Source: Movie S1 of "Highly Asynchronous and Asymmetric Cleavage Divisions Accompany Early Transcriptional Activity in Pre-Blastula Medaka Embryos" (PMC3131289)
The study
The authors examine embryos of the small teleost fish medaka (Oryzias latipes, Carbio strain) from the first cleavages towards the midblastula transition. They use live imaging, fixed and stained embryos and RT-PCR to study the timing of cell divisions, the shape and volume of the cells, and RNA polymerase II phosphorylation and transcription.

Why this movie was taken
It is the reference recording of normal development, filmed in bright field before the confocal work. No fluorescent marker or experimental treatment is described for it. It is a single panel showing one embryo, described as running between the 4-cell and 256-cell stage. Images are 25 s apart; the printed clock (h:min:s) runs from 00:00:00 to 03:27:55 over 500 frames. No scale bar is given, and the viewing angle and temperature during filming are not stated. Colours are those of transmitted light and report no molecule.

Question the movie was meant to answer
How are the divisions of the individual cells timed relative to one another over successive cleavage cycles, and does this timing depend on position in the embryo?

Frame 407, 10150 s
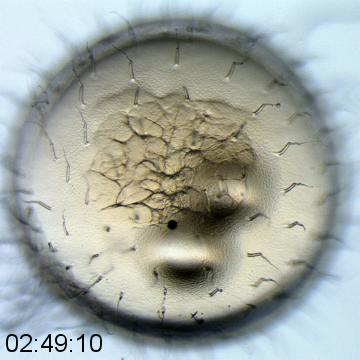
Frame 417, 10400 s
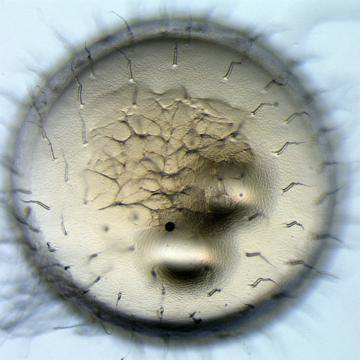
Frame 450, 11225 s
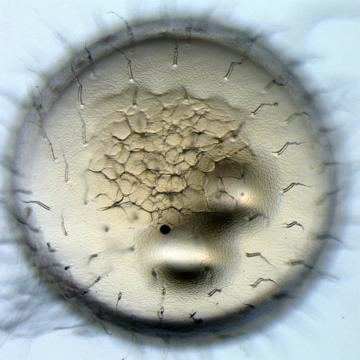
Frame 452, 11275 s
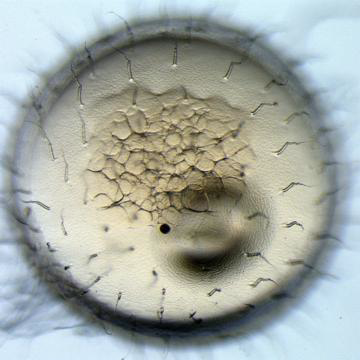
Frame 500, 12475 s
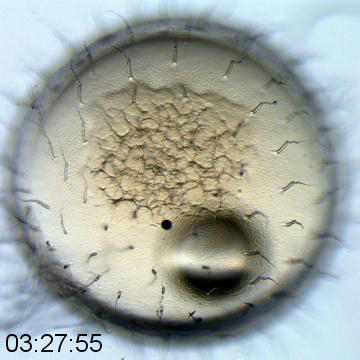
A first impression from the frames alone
Furrows spread from centre to margin while each round stays distinct. Seen: at the seventh cleavage central cells subdivide from about 10950 s, cells partway out by 11075-11225 s, and the upper-left marginal cell gains an edge at about 11225-11350 s. That cell lies far from the oil droplets. At the sixth cleavage inner edges appear at 8400-8550 s and outer ones at 8800-9100 s. Established: other teleosts show centre-to-margin division waves, and some smaller medaka cells enter anaphase earlier from about the 32-cell stage (PMC10834446). Inference: timing depends on position, with outer cells lagging by about 5-10 min, before any visible lengthening of the cycle. Cell volume, access to yolk and a travelling mitotic wave could each explain it.

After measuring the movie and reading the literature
Central fish-embryo cells divide before edge cells
In two symmetric medaka embryos, the two division rounds that lead from 32 to 128 cells start a few minutes earlier in the middle than at the rim, which is the pattern the paper itself reports and names "metasynchronous" division.

What could not be tested comes first: the cause of the delay. Separating cell volume, yolk contact and a signal passed between cells needs 3D volumes and perturbation, which these movies lack. I also could not time earlier rounds of Movie S1 as a synchronous control.

What is seen: central cells of this medaka embryo divide before marginal ones. At the sixth cleavage inner edges appear at about frames 337-343 and outer ones at about 349-358. At the seventh, central cells split at about 438-446 and the large upper-left cell at about 449-455. Measured as local image change, outer tiles were later than the inner median in 55 of 63 and 51 of 63. Using only the left part of the cap, far from the shifting oil droplets, the counts were 36 of 42 and 39 of 42. The lag is modest: about 1-4 min typically and 4-6 min for the latest cells. The reader's 5-10 min is too high, and at the seventh round ring peaks nearly coincide and the onset interval touches zero.

Late-looking edges could be an optical effect, but nuclei agree. In Movie S2 nuclear condensation is later in the outer third by 5.5 min at 32-64 cells (rho 0.63, 36 nuclei) and 3.4 min at 64-128 cells (rho 0.48, 65 nuclei). In Movie S3, an asymmetric embryo, there is no significant radial trend in 4 of 4 rounds and a straight pole-to-pole gradient in 3 of 4, although tracking there lost 17-26% of nuclei. The claim therefore covers two symmetric embryos, not all medaka embryos.

Size remains a live rival. In Movie S2 radius predicts timing beyond projected area at 32-64 and 64-128 cells, but at 16-32 cells area does so and radius does not.

The source paper (PMC3131289) reports the finding outright. It cites Movie S1 for centre-to-periphery waves, counts them in Fig 1 (30% of embryos at 32-64 cells, 79% at 64-128), shows them in Figs S1-S3, and ties them to symmetry in Figs S4-S5. Figs 2 and S7 were also checked. A later medaka study agrees that some smaller cells divide earlier. What is left as new is small: lag numbers for this movie, and a radial order in Movie S2 at a round that the Fig S2 legend calls random.

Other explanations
1. Cell volume. For: PMC10834446 says some smaller cells enter anaphase earlier and inner blastomeres are smaller; in Movie S2 at 16-32 cells projected area predicts time given radius (partial 0.45, CI 0.11-0.79) while radius given area does not (0.10, CI -0.51 to 0.54). Against: at 32-64 and 64-128 cells the reverse holds (radius given area 0.67, CI 0.40-0.84, and 0.32, CI 0.06-0.56; area given radius -0.35, CI -0.65 to 0.14, and -0.04, CI -0.30 to 0.24). Area is 2D and Voronoi-based, and correlates with radius at 0.68-0.83 in those rounds. Not excluded: 0.4 as main cause.
2. Yolk access at the margin: needs 3D contact data, cannot be run here. 0.3.
3. Travelling trigger wave between cells: needs perturbation or finer nuclear timing, cannot be run. S3's pole-to-pole order fits either a wave or a phase gradient. 0.1.
4. Marginal furrows merely seen late: may add to the Movie S1 lag, but cannot explain the nuclei in Movie S2. 0.05 as sole cause.
5. Oil droplets or stage jumps: the lag remains in the left part of the cap (36 of 42, 39 of 42). Frames of the droplet events were not masked. 0.02 as sole cause.

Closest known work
PMC3131289 (source, opened): same movie, same claim, same stages; nearest known result. Left as new: furrow-lag numbers for Movie S1, and a radial order already at 32-64 cells in Movie S2. PMC10834446 (opened, passages): medaka; some smaller cells enter anaphase earlier at about 32 cells, inner blastomeres smaller, cycle lengthening one round earlier inside; no radial furrow wave in the passages read. PMC13680386 (opened, passages): zebrafish, meta-synchrony in cycles 7-9 then asynchrony; other species, fixed. PMC10978805 (review, opened, passages): self-organised waves against size-based timing.

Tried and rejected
Ring curves over the whole movie, to use cleavages 4-5 as synchronous controls: spoiled by droplet and stage jumps. Thresholded inner/outer nuclear area: too noisy. Tile half-rise: hits the window edge in many central tiles, so replaced by bootstrap onset, centroid and tile counts. Planar gradient in Movie S1: rejected. Dropping late outliers in nuclear timing did not change the result. Searches 24 and 25 gave little closer.

